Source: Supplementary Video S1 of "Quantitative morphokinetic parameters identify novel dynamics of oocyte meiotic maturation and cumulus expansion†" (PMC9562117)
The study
The authors culture mouse oocytes in a closed time-lapse incubator (EmbryoScope+) used for human embryos, to set baseline timings for in vitro maturation and to measure the cumulus cell layer around the oocyte.

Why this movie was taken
It shows the baseline condition, with no test drug. Oocytes are from 6-12-week-old CD1 females primed with PMSG; culture starts after removal of milrinone, which holds oocytes in prophase I. Panels labelled "Denuded oocyte(s)" (left) had their cumulus cells stripped off; panels labelled "COC(s)" (right) are intact cumulus-oocyte complexes, in a different medium with serum and EGF. Transmitted red LED light, no fluorescent markers. The movie opens with one well of each type and ends with a 4 x 4 grid of 16 wells of each; the clock probably restarts between these parts (not stated). Images every 10 min for 16 h at 37°C; hours are printed in each panel. No scale bar; microwells are about 250 µm wide.

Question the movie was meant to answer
What visible changes occur in the oocyte and in the cumulus layer during culture, when, and how alike are they between wells?

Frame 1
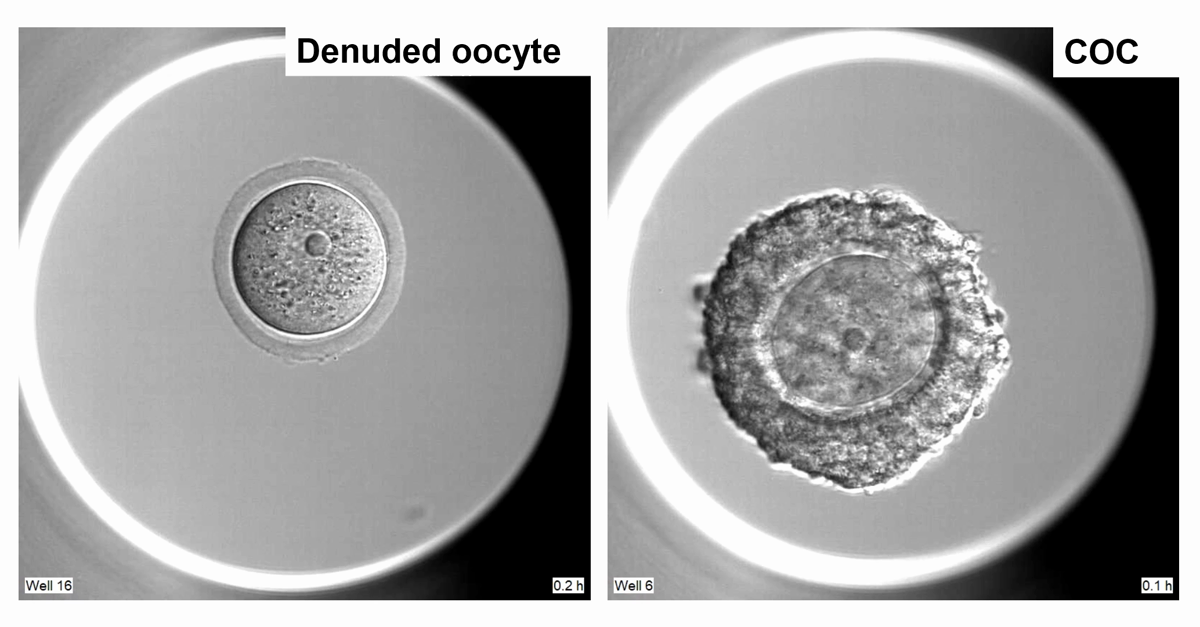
Both oocytes are still held in prophase I, at the start of the release that should let them resume meiosis. A fully grown mouse oocyte keeps its chromosomes in a large nucleus, the germinal vesicle, while high cAMP keeps CDK1 inactive. Milrinone sustains that arrest by blocking the phosphodiesterase PDE3A; from other work, its removal lets cAMP fall and CDK1 activate, leading to germinal vesicle breakdown, spindle assembly and, hours later, polar body extrusion and arrest at metaphase II.

The denuded oocyte fills its zona pellucida closely, with no polar body visible. The smooth disc within its granular cytoplasm, roughly 11 µm across if scaled to the well, is probably the nucleolus; the surrounding nuclear envelope is hard to resolve. A similar disc shows through the cumulus of the COC, so both nuclei are probably intact.

The COC's cumulus cells are packed into a compact coat, with only a few cells protruding from its edge. In vivo they supply the oocyte through gap junctions; EGF normally drives them to secrete hyaluronan and spread apart. The experiment will time both programmes, but as medium and cumulus differ together, differences between panels cannot be assigned to cumulus alone.

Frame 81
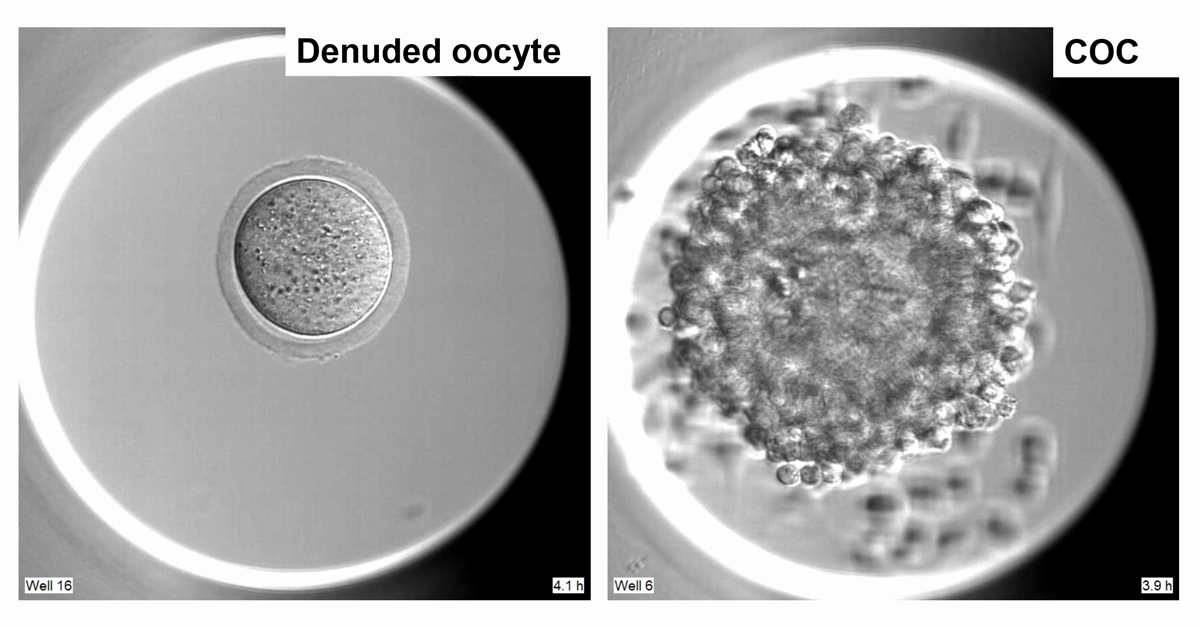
The denuded oocyte has resumed meiosis. Its nucleolus is sharp at 0.6 h, faint at 0.8 h and gone by 1.0 h, as expected when CDK1 dismantles the germinal vesicle; in other work with this incubator, breakdown in denuded mouse oocytes averaged 0.91 h (PMC11099657). The cell then looks steady to 4.1 h, with no polar body; it is probably assembling its first spindle, which is not resolvable here. The COC's nucleolus is lost from view just as early, between 0.8 and 1.0 h, but the overlying cumulus makes breakdown there only likely.

The cumulus is loosening. The complex widens by roughly a fifth, mostly after 2.6 h, and its edge changes from a compact sheet to separate, rounded cells, while the oocyte's outline is lost behind them. This fits EGF-receptor signalling that weakens cell contacts and, from other work, induces HAS2 to make hyaluronan.

Out-of-focus cells outside the mass, a few already at 0.8 h and many more by 2 h, are often elongated at first and many rounder by 3.9 h. They have probably left the complex and attached to the well floor, an early step that precedes most of the swelling and is perhaps independent of it.

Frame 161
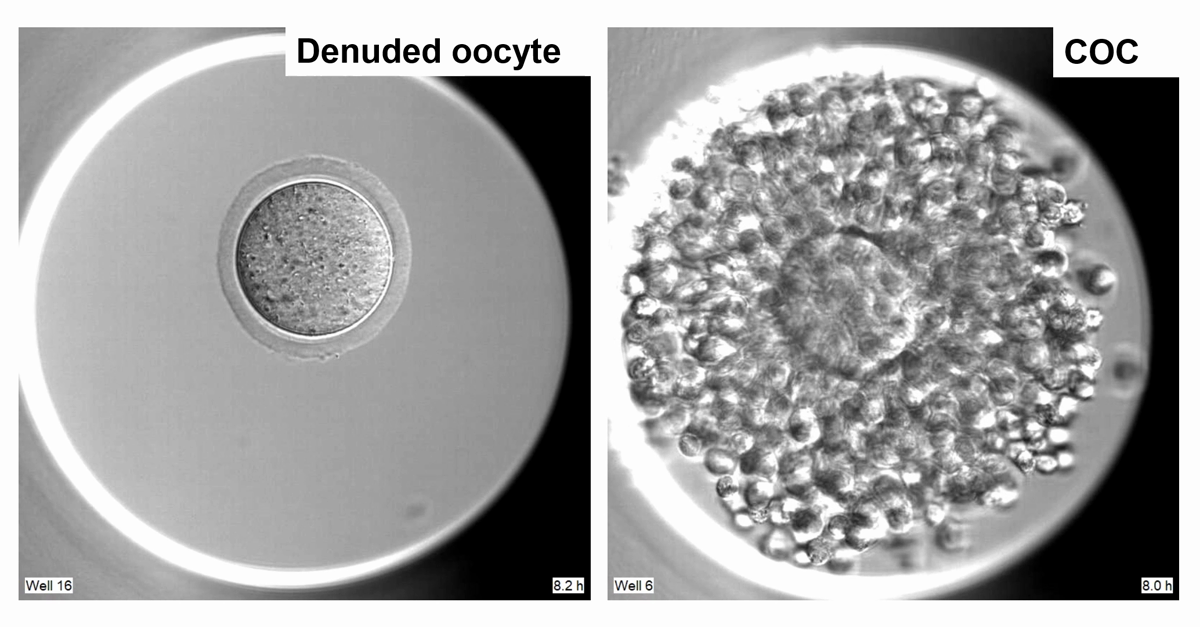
The cumulus is now swelling through its whole depth. The COC widens by roughly another 30%, fastest until about 6 h and then more slowly. As it already meets the well wall on one side, the slowing could reflect confinement as well as reduced matrix production. Cells that overlapped as a dense mass now sit as separate spheres with gaps between them. The gaps probably hold hyaluronan, which draws in water. In other work, inter-alpha-inhibitor heavy chains, supplied here by serum, and TNFAIP6 and PTX3 cross-link it so that spread cells stay together, as these do.

The oocyte's outline returns from about 6 h and sharpens by 8 h, as expected if the layer covering it thins. Cells remain close around it, and its meiotic stage cannot be read.

The denuded oocyte keeps its size, its granules shifting modestly, with no polar body at 8.2 h. It is probably still in meiosis I, with chromosomes aligning on the spindle before anaphase.

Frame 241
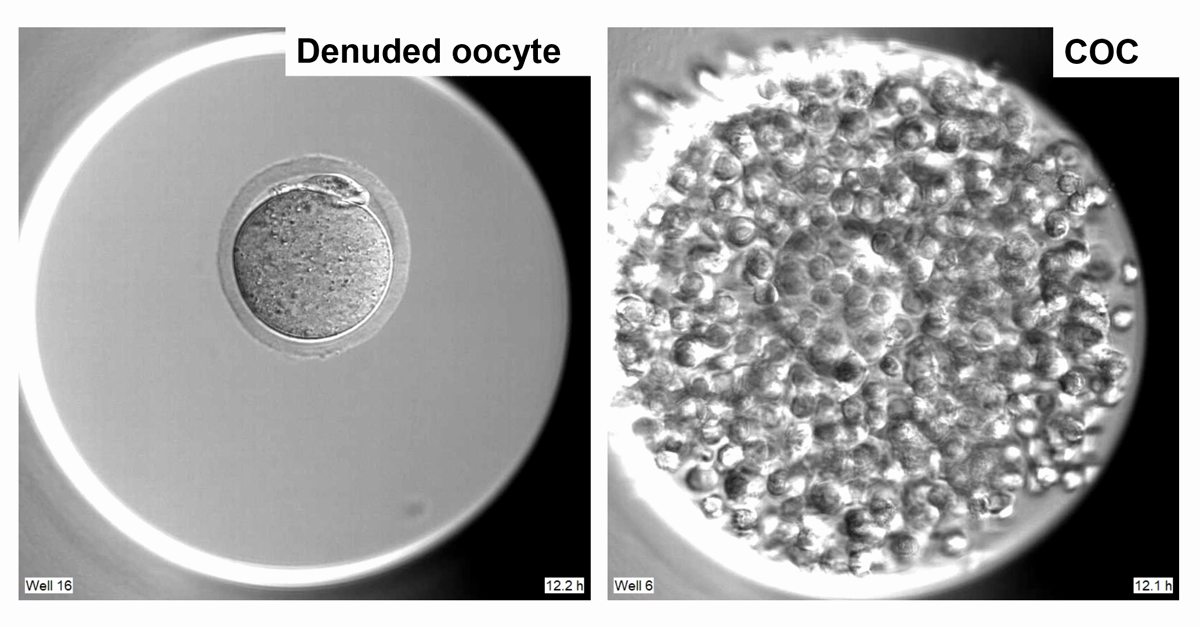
The denuded oocyte has completed meiosis I: it divides asymmetrically, and a first polar body appears between 8.5 and 8.7 h, more than 7.5 h after its nucleolus disappeared, close to the 8.84 h average for control oocytes in other work (PMC11099657). An off-centre spindle, moved to the cortex by actin in other work, explains how the oocyte sheds half its chromosome content yet keeps almost its full diameter. The polar body is elongated, trails a small vesicle from about 9.6 h and shifts about a quarter-turn around the oocyte by 10.7 h, more slowly afterwards, ending flattened beneath the zona. From about 9.8 h the granular cytoplasm barely turns while the polar body travels roughly another 30°, so in this later part it probably slides over the oocyte rather than being carried by rotation; earlier, the cytoplasm rearranges too much to tell. The oocyte is probably now forming its second spindle and approaching metaphase II arrest, neither visible here.

The COC expands only slightly further, now nearly filling its well and apparently crossing one rim. Loosening instead reaches the innermost cumulus: cells over the oocyte, indistinct at 8 h, become separate spheres by about 10.7 h. Matrix has probably reached this layer last, though settling focus may contribute. These cells hide any polar body.

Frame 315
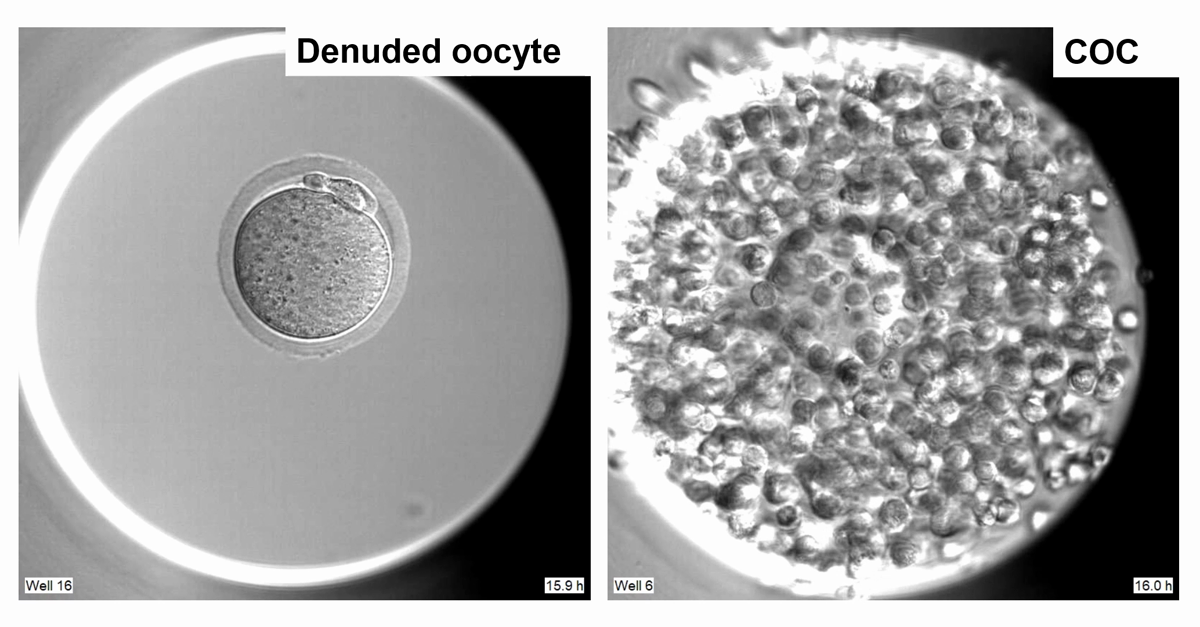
The denuded oocyte has stopped changing, as expected of a mature egg waiting for sperm. From 12.2 to 15.9 h it keeps its size, with no second division or pronucleus visible. This fits metaphase II arrest, where EMI2 in other work blocks the APC/C and keeps CDK1 active, but the spindle is not resolved. The polar body stays in place. A small vesicle, already separate beside it at 12.2 h, lies against its end after about 15 h, so the late two-lobed profile need not be a new split; the polar body had probably shed this fragment earlier and is now only changing shape.

The cumulus has little room left to widen, so its outer extent says little about continuing matrix production. A few cells now lie farther beyond the well rim. Over the oocyte, cells thin out and clear gaps widen, fastest after about 14 h, which supports continued loosening of the innermost layer. One cell there shrinks to a small dark body, perhaps dying or leaving focus. The COC oocyte's meiotic stage remains unreadable.

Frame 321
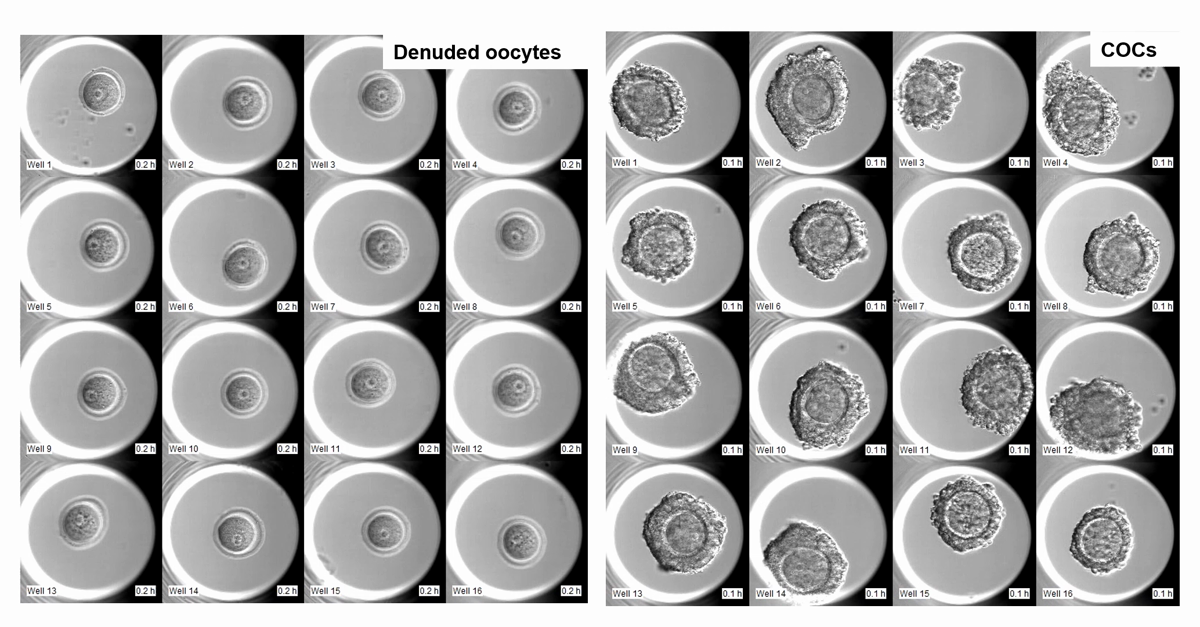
All the oocytes here are at the start of culture: the clock has restarted with 16 wells of each type, so the compact coats are a fresh baseline, not a reversal of expansion. A nucleolus-like disc is visible in all the denuded oocytes, least distinctly in Wells 13 and 16, and no polar body is evident, which fits a cohort still in prophase I. In some the disc is central, in others clearly toward the cortex (Wells 5 and 9, for example), so nuclear position probably differs even before meiosis resumes.

The COCs vary more. Their cumulus ranges from a thin, even coat (Well 16, about 125–130 µm across if scaled to the well) to thick, lopsided ones (Well 2, up to about 190 µm), probably reflecting follicle history and handling at collection. Cells are tightly packed in all, so matrix expansion has not visibly begun. Expansion is therefore best judged against each complex's own starting size, and with caution where it already touches the wall, as in Wells 11 and 14. Cumulus hides most nuclei.

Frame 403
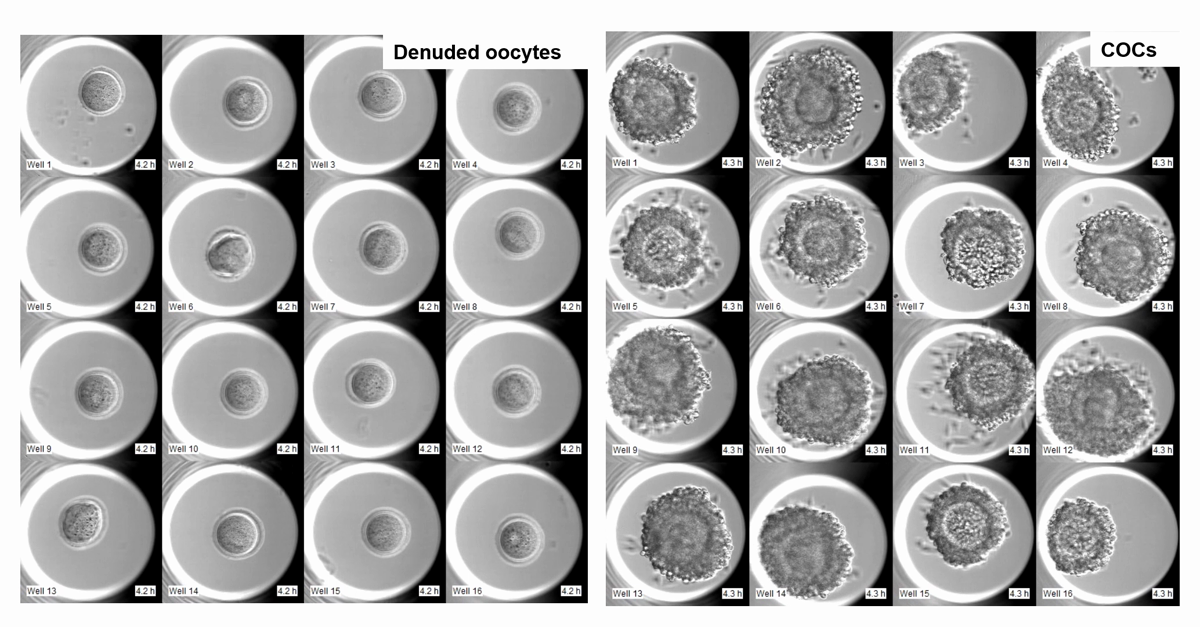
The denuded oocytes have resumed meiosis almost together: their nucleoli, visible in all 16 wells at the start, are last resolved between about 0.4 and 0.9 h and are gone from every well by 1.1 h, Well 1 being the last. None returns, so germinal vesicle breakdown is synchronous and early, as expected when the brake on PDE3A is lifted from all at once; other work in this incubator gives 0.91 h (PMC11099657). Pale, granule-poor zones then show inside some oocytes, such as Wells 3, 9 and 16 at about 2.5–4 h; they may mark chromosomes and a forming spindle that exclude organelles. No polar body is evident. The oocyte in Well 6 is the outlier: from about 1.1 to 2.2 h it becomes misshapen and pulls away from part of its zona, far too early for polar body extrusion, so probably through damage or osmotic stress. Well 13 also looks irregular from about 2 h.

The COCs first become rounder as projecting cumulus is drawn in or repositioned, then widen modestly, roughly 10–20% in those with free edges. Rounded cells now stud most borders, probably as contacts weaken and hyaluronan begins to accumulate. Outlying cells vary more: many surround Wells 11 and 12 by about 2–3 h, yet few surround Wells 7 and 16. This supports cell departure being partly independent of matrix swelling.

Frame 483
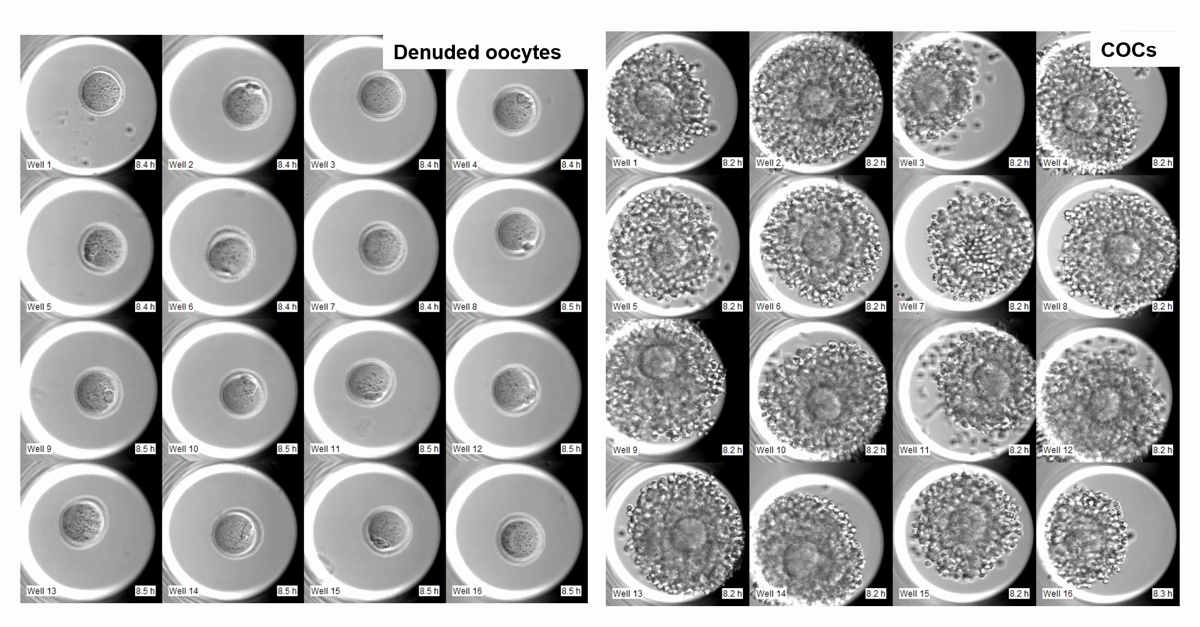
The denuded oocytes are entering first polar body extrusion, and timing now separates the wells. Lobes appear beneath the zona or over the oocyte in ten of the sixteen by about 8.4 h: Well 2 first at about 7.3 h, Well 15 by 7.7 h, Wells 4 and 12 by 7.9 h, then Well 10 and, nearly together, Wells 5, 8, 9, 11 and 14. In Well 8 a clear, granule-poor patch lies at the cortex from about 6 h exactly where the polar body later emerges, so it is probably the spindle already parked there. Wells 1, 3, 6, 7, 13 and 16 show no polar body yet; their oocytes may still be aligning chromosomes. Well 6's oocyte becomes rounder, so its early deformation did not simply progress to degeneration.

All the COCs are now expanding. Between about 4.3 and 8.2 h those with free edges widen by roughly 20–30%, reaching about 40–50% above their starting size in Wells 6 and 15, and the thin coat of Well 16 grows about twice as fast as before. Cells separate throughout, probably as hyaluronan fills the gaps, and oocyte outlines emerge from about 6.4 h in many wells. In Well 7, cells still cover the oocyte. Outlying cells become rounder around Well 11 but dwindle around Well 6, probably overtaken by the expanding mass.

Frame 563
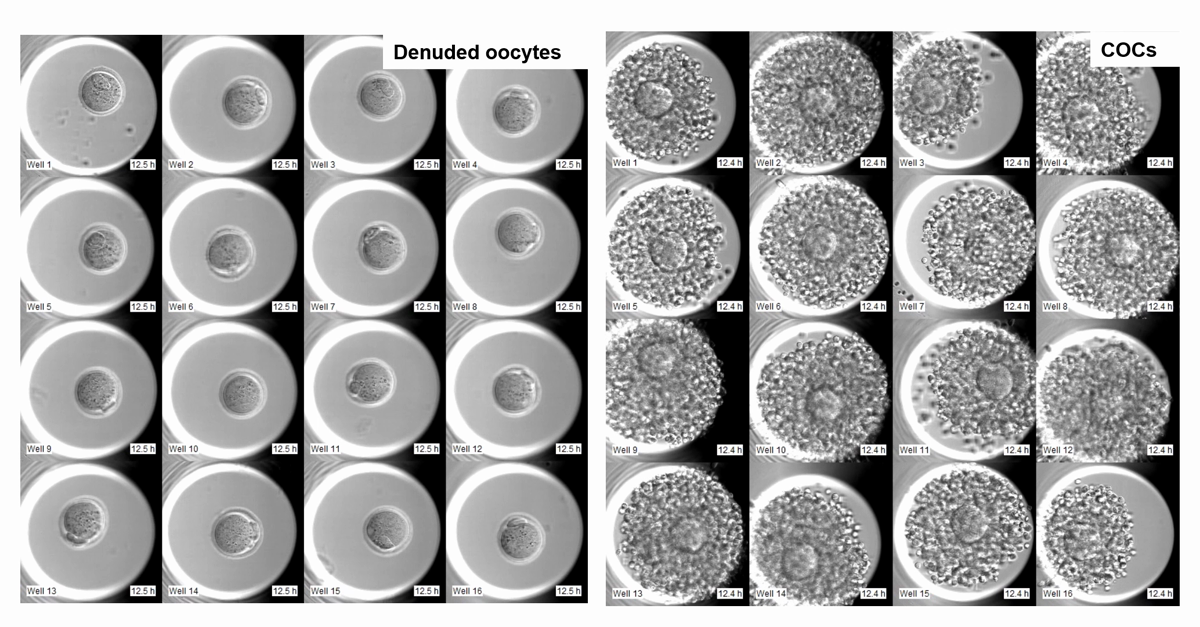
The denuded cohort finishes meiosis I within about an hour of the last frame's first wave. The six oocytes still without a polar body at 8.4 h all gain a polar body-like lobe: Wells 6 and 7 by 8.6 h, Well 16 by 8.8 h, Well 1 by about 9.0 h, and Wells 3 and 13 by 9.4 h. The whole cohort has therefore divided within roughly two hours, probably because each oocyte satisfies its spindle checkpoint at a slightly different time. Well 6, misshapen early, still buds a small separate body, so it too probably reached anaphase. Polar bodies then wander: in Wells 1 and 3 they leave the rim to lie face-on over the oocyte as a rounded outline, in Wells 11 and 13 they move partway round it, and in Well 10 the polar body passes out of view at about 11.5 h. A late count of rim lobes would miss some of these.

Cumulus expansion is levelling off. Even complexes with a free edge, such as Wells 3, 7 and 16, widen only by roughly 5–10%, so confinement cannot fully explain the slowing; hyaluronan production is probably declining. In other work, COCs from young mice likewise expanded fastest at 5–8 h and then slowed (PMC10652338). Internal loosening continues: Well 7's crowded, radially aligned cells spread apart, and oocyte outlines sharpen in Wells 1, 5 and 11. Cumulus now obscures the oocyte in Well 12, so expansion does not always improve the view.

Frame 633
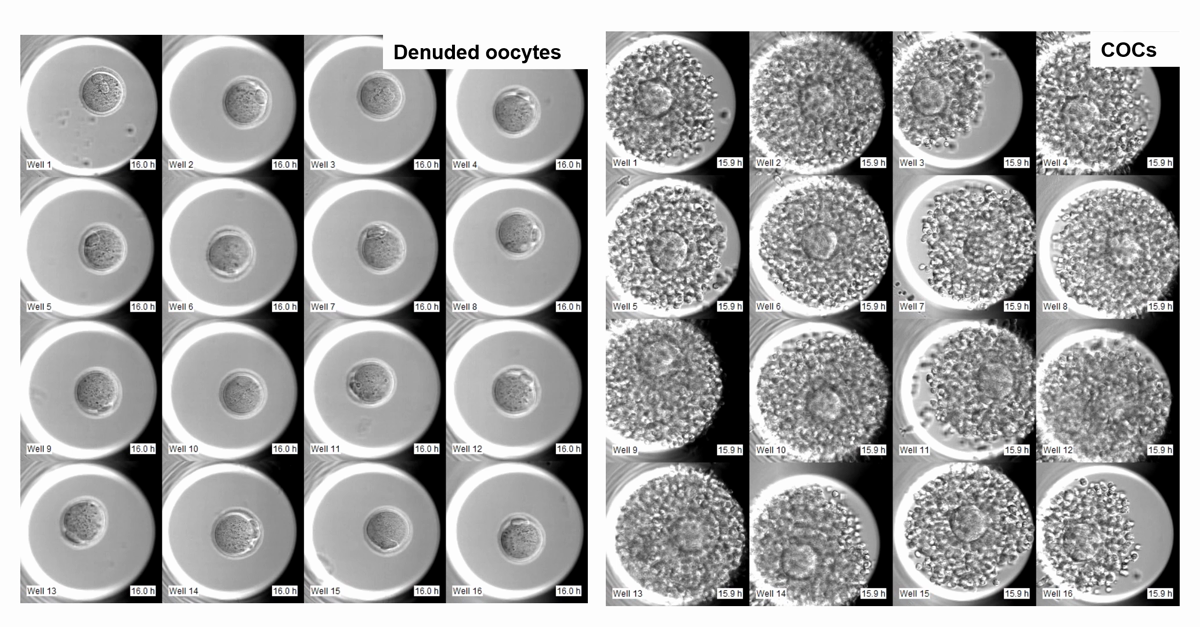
The denuded oocytes have finished visible maturation and are holding. A polar body remains visible in almost every well and no oocyte cleaves, consistent with metaphase II arrest across the cohort. In Wells 1 and 3 it still lies face-on over the oocyte as a rounded outline that becomes smaller and rounder by 16 h, which is remodelling of an existing polar body rather than late extrusion or a reformed nucleus. In Well 10 it stays hidden, and in Well 6 it is faint beneath the oocyte. Elsewhere small shifts in the lobes' shape probably reflect sliding or remodelling.

Cumulus expansion has reached a plateau: free edges in Wells 1, 3 and 16 barely advance (Well 16 widens by only about 2%), supporting declining matrix production rather than confinement alone. The coats stay coherent, as expected of cross-linked hyaluronan. Cells fringe the rims of full wells such as 2 and 9, probably spilling over them. Oocyte visibility still differs: Wells 1 and 5 stay clear, Well 12 obscured. Final coat size therefore reflects starting cumulus and well space as well as expansion itself.

